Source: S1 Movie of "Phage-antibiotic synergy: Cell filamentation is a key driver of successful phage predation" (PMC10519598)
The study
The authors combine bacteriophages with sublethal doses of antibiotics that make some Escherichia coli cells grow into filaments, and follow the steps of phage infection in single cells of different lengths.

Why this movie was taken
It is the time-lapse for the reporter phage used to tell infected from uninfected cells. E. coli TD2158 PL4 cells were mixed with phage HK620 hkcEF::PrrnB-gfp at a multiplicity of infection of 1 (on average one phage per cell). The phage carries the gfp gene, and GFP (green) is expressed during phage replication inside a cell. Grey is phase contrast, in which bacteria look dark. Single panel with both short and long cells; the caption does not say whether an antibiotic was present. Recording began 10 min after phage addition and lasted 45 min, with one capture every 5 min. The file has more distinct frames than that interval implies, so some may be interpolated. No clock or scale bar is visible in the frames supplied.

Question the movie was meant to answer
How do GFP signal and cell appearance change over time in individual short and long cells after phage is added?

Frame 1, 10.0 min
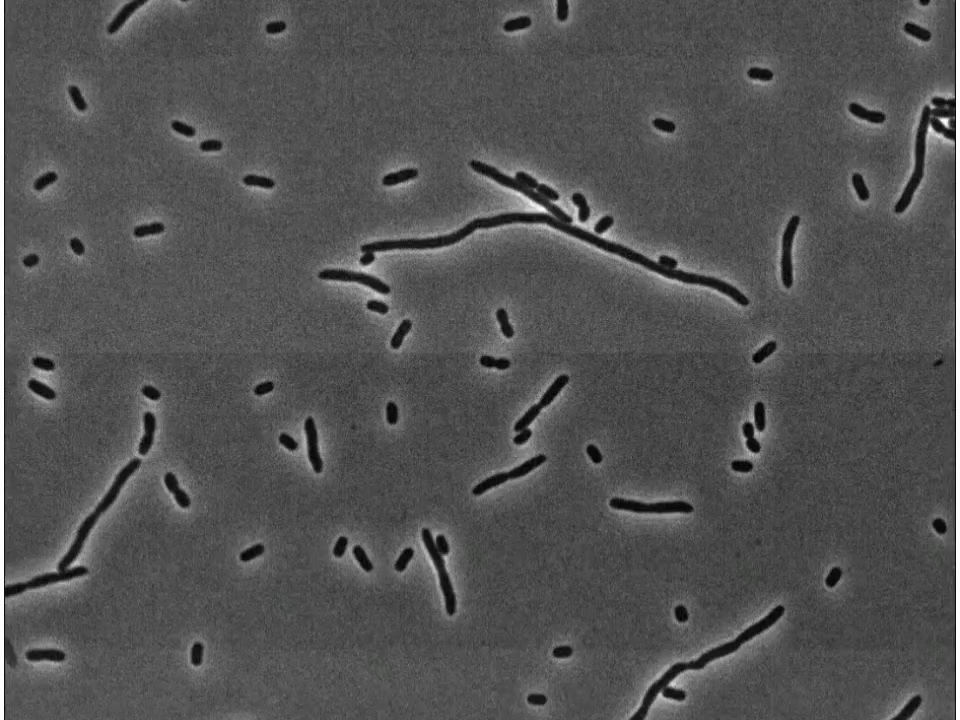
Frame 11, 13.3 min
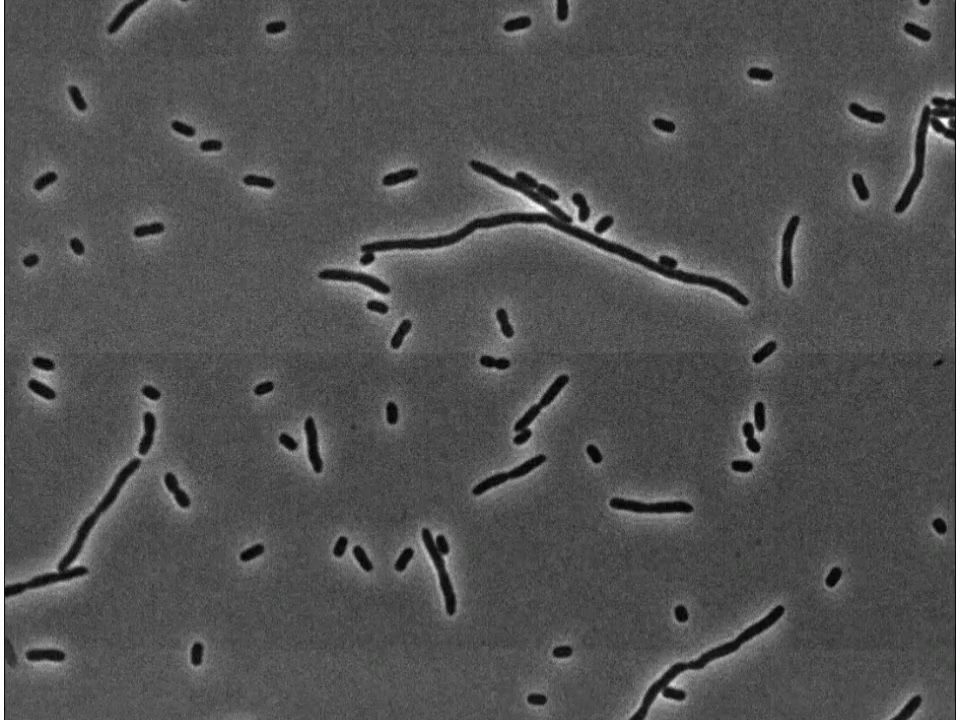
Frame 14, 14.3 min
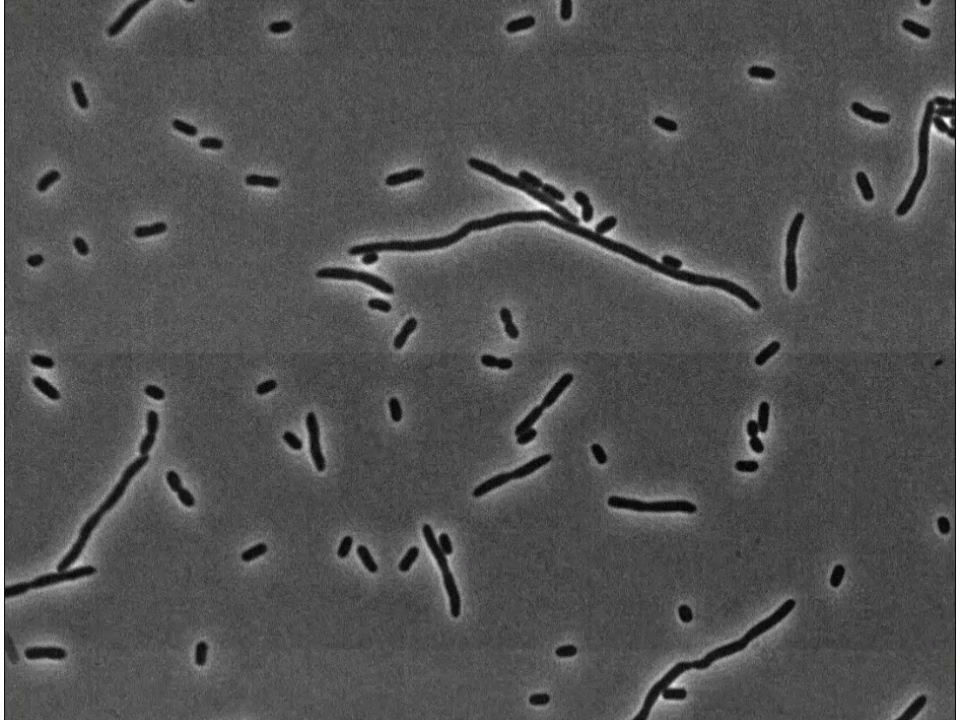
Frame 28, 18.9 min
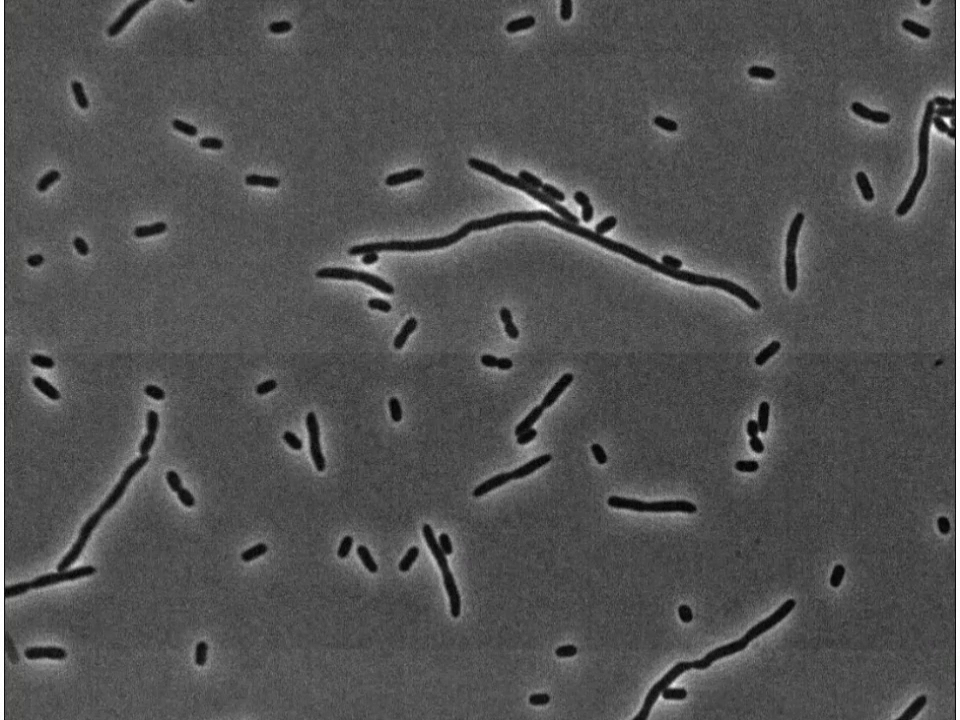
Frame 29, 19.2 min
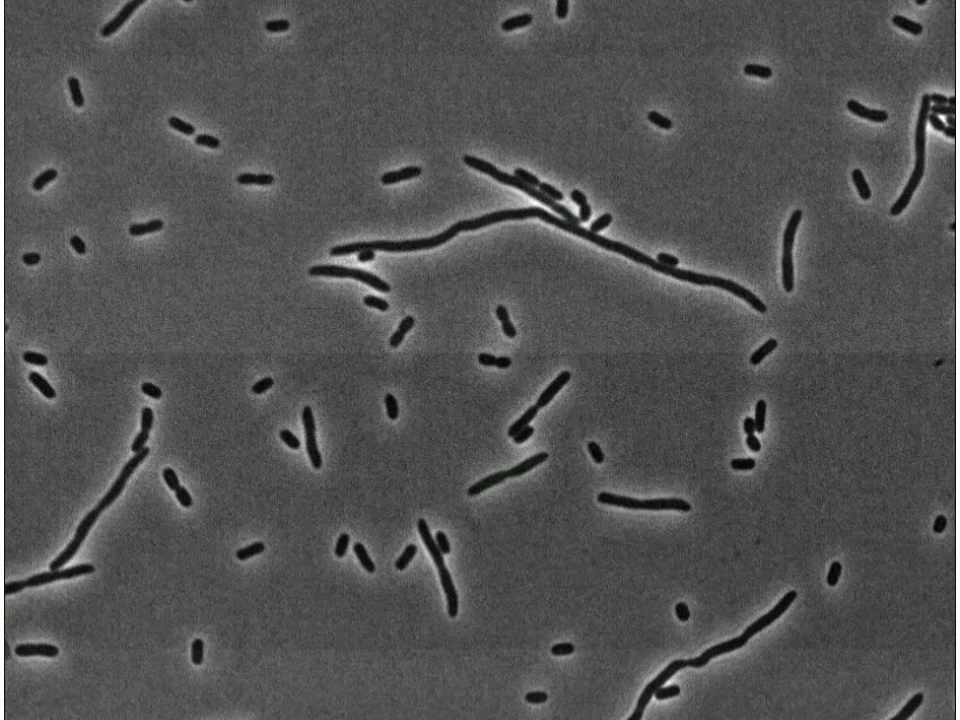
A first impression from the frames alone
Infected cells already constricting appear to stall before separating, while GFP-negative rods go on to split. Seen: the two central rods are already waisted at 10 min and become GFP-positive in both lobes. One is still bilobed when it disappears by 48.8 min, and the other is still bilobed at 55 min. The waisted filament also keeps its lobes joined until it lyses. Over the same period several GFP-negative constricted rods bend sharply and separate into angled pairs. Known: some temperate phages, including lambda, make early proteins such as Kil that block FtsZ. Inference: HK620 may halt cytokinesis after constriction has begun, separately from the general slowing of elongation. This would matter here because a phage that blocks division could itself add to cell length. Alternatives are sublethal antibiotic effects, simple loss of biosynthetic capacity, or daughters that have already sealed but remain end to end.

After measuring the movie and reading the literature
Infected bacteria stay half-divided while some neighbours split
In one movie, none of six infected bacteria that had begun pinching in two was seen to separate before bursting or the end of recording, while three of four uninfected pinched rods did; infected cells also slowed their growth to under half the uninfected rate, which may be enough to explain it.

A bacterium caught halfway through dividing when a phage takes over could finish and let one daughter escape, or freeze. The first reader thought this movie shows freezing, through a block separate from slower growth.

The test for that separate block came out null. Waist loss per unit of elongation from 10 to 25 min overlaps between infected and uninfected cells (hand arithmetic on). Mechanism tests with FtsZ or membrane labels, phage mutants or an antibiotic-free control cannot be run here.

The pattern itself is present. The file has ten true captures five minutes apart. Of six waisted cells that became GFP-positive, none was seen to separate; of four waisted GFP-negative rods, three did. Fisher p is 0.033, but this is one unblinded field with cutoffs chosen afterwards; without the waist criterion, 0 of 26 against 3 of 17 gives about 0.055. The upper central rod narrowed from 0.72 to 0.54 by 25 min, then held until lysis. The waisted filament stayed near 0.5 from 10 to 45 min. The lower central rod stayed near 0.6 until 40 min, then narrowed to 0.39 under bright GFP, still bilobed at 55 min. One uninfected waisted rod also never split.

Infected cells elongated almost normally at first (10.6 versus 12.7 per thousand per min), then at under half the uninfected rate (5.2 versus 12.0, p = 1e-4). General takeover of host synthesis may therefore be enough. Two infected cells elongated early with little pinching, which leaves room for a dedicated inhibitor; two others pinched normally until 20-25 min, which counts against one acting early in every cell. Antibiotic is probably present and could explain the two filaments, less easily the four short infected rods. One filament may already be sealed, and unequal lobe GFP means this is not excluded for the lower rod.

I found no report of this in the source paper. Both figures that show this experiment, Fig 5 and S4 Fig, plot infection rate and GFP only, and the text attributes failed division to antibiotics. The nearest known result is that lambda lytic cells lack division and extend more slowly (PMC5300877). Lambda Kil and T5 Hdi act on FtsZ. An HK620 kil gene was not verified.

What remains new is small: HK620, and six cells followed from mid-constriction. Seen: no separation, and slower growth. Untested: cause and mechanism. A useful test needs antibiotic-free cells, FtsZ and membrane labels, and many fields scored blind with growth matching.

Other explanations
1. Dedicated early division inhibitor (Kil-like). For: filament 44 (length 91 to 100 px, waist 0.49 to 0.57, 10-20 min) and rod 30 (33 to 37 px, 0.64 to 0.61, 10-25 min) elongate with little pinching: 2 of 6 clearly, 28 possibly but noisy. Lambda Kil blocks FtsZ rings, P22 has kil, epsilon34 a homologue. Against: 27 and 33 pinch until 20-25 min about as fast per unit of growth as negatives; the growth-matched comparison is null; HK620 kil was not verified. About 20%.

2. Antibiotic, not stated in the caption. For: the many filaments suggest treatment (untreated: 1% reach 5.2 um), and cephalexin inhibits septal synthesis (established knowledge); could explain 44 and 33 without phage. Against: it does not easily explain 4 infected short rods (27, 30, 28, 22) staying joined while 3 of 4 uninfected rods split. As sole cause about 12%.

3. Lobes already sealed. For: 33 has a waist near the resolution limit; touching GFP-positive pair 41 looks like two cells from about 10-15 min. Against: waists of 0.5-0.8 in 27, 28, 22 and 44 are open; both lobes fluoresce and vanish in the same interval. GFP ratio is near 1 in 27, 33 and 44 (0.87-1.18) but NOT in 30 (0.65-1.36) or 22 (0.52-1.0), so equality does not settle this. About 8% for the set, plausible for 33 and not excluded for 30.

4. Chance or selection: about 10-15%. The cutoff-free comparison, 0/26 vs 3/17, gives p about 0.055.

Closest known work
Nearest: PMC5300877 (opened, passages). Lambda lytic cells show lack of division and slower length extension. Same combined phenotype in a related temperate coliphage. Left as new: HK620, and following 6 cells already constricting at the start.

PMC3961180 (opened, passages): lambda Kil blocks FtsZ rings and division, including on lytic induction; cites P22 kil. Same proposed mechanism; different phage, with Z-rings and cell length as readout.

PMC10714956 (opened, passages): T5 Hdi removes FtsZ rings within 10 min of infection and prevents division before lysis. Same principle; different phage.

PMC9372555 (opened, passages): T7 and K1F mislocalise FtsZ, and cells elongate. Same principle; different phages.

PMC11762379 (opened, passages): Kil family, HK629 example; HK620 not in the passages returned.

PMC2629481 (opened, passages): P22-like epsilon34 has a kil homologue; HK620's not stated.

PMC5928155 (opened, passages): HK620 Abc2 matches P22; no kil found.

PMC4506075 (opened, passages): builds HK620 GFP reporters; no phage effect on division found.

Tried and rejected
- A stall separate from slower growth: waist loss per unit of elongation at 10-25 min overlaps between groups (hand arithmetic on). After 25 min most infected values are low (27 0.16, 33 0.10, 44 0.12, 30 0.10 to 40 min) but 28 is 0.81, 30 is 0.87 if taken to 45 min, 22 reverses, and negative 15 is 0.23 against 0.88 for negative 18, so this does not separate the groups either.
- Equal GFP in both lobes as proof of open cytoplasm: fails for 30 and 22.
- Bent GFP-positive cells 10, 40 and 48: low ratios through curvature, not counted as waisted.
- Tracks after lysis or splitting (27 and 33 from 50 min, 28 at 55, 22 from 50, 19 after 30, 38/41 merged, 39) jumped or changed meaning and were discarded.
- GFP-positive pairs 41 and 12/13 look already separate early and cannot test stalling.
- GFP-negative pair 39 visibly opens into an angled pair but its tracking failed, so it is not in the count.
- Fig 5a panels did not match the movie field, so the antibiotic was not identified.

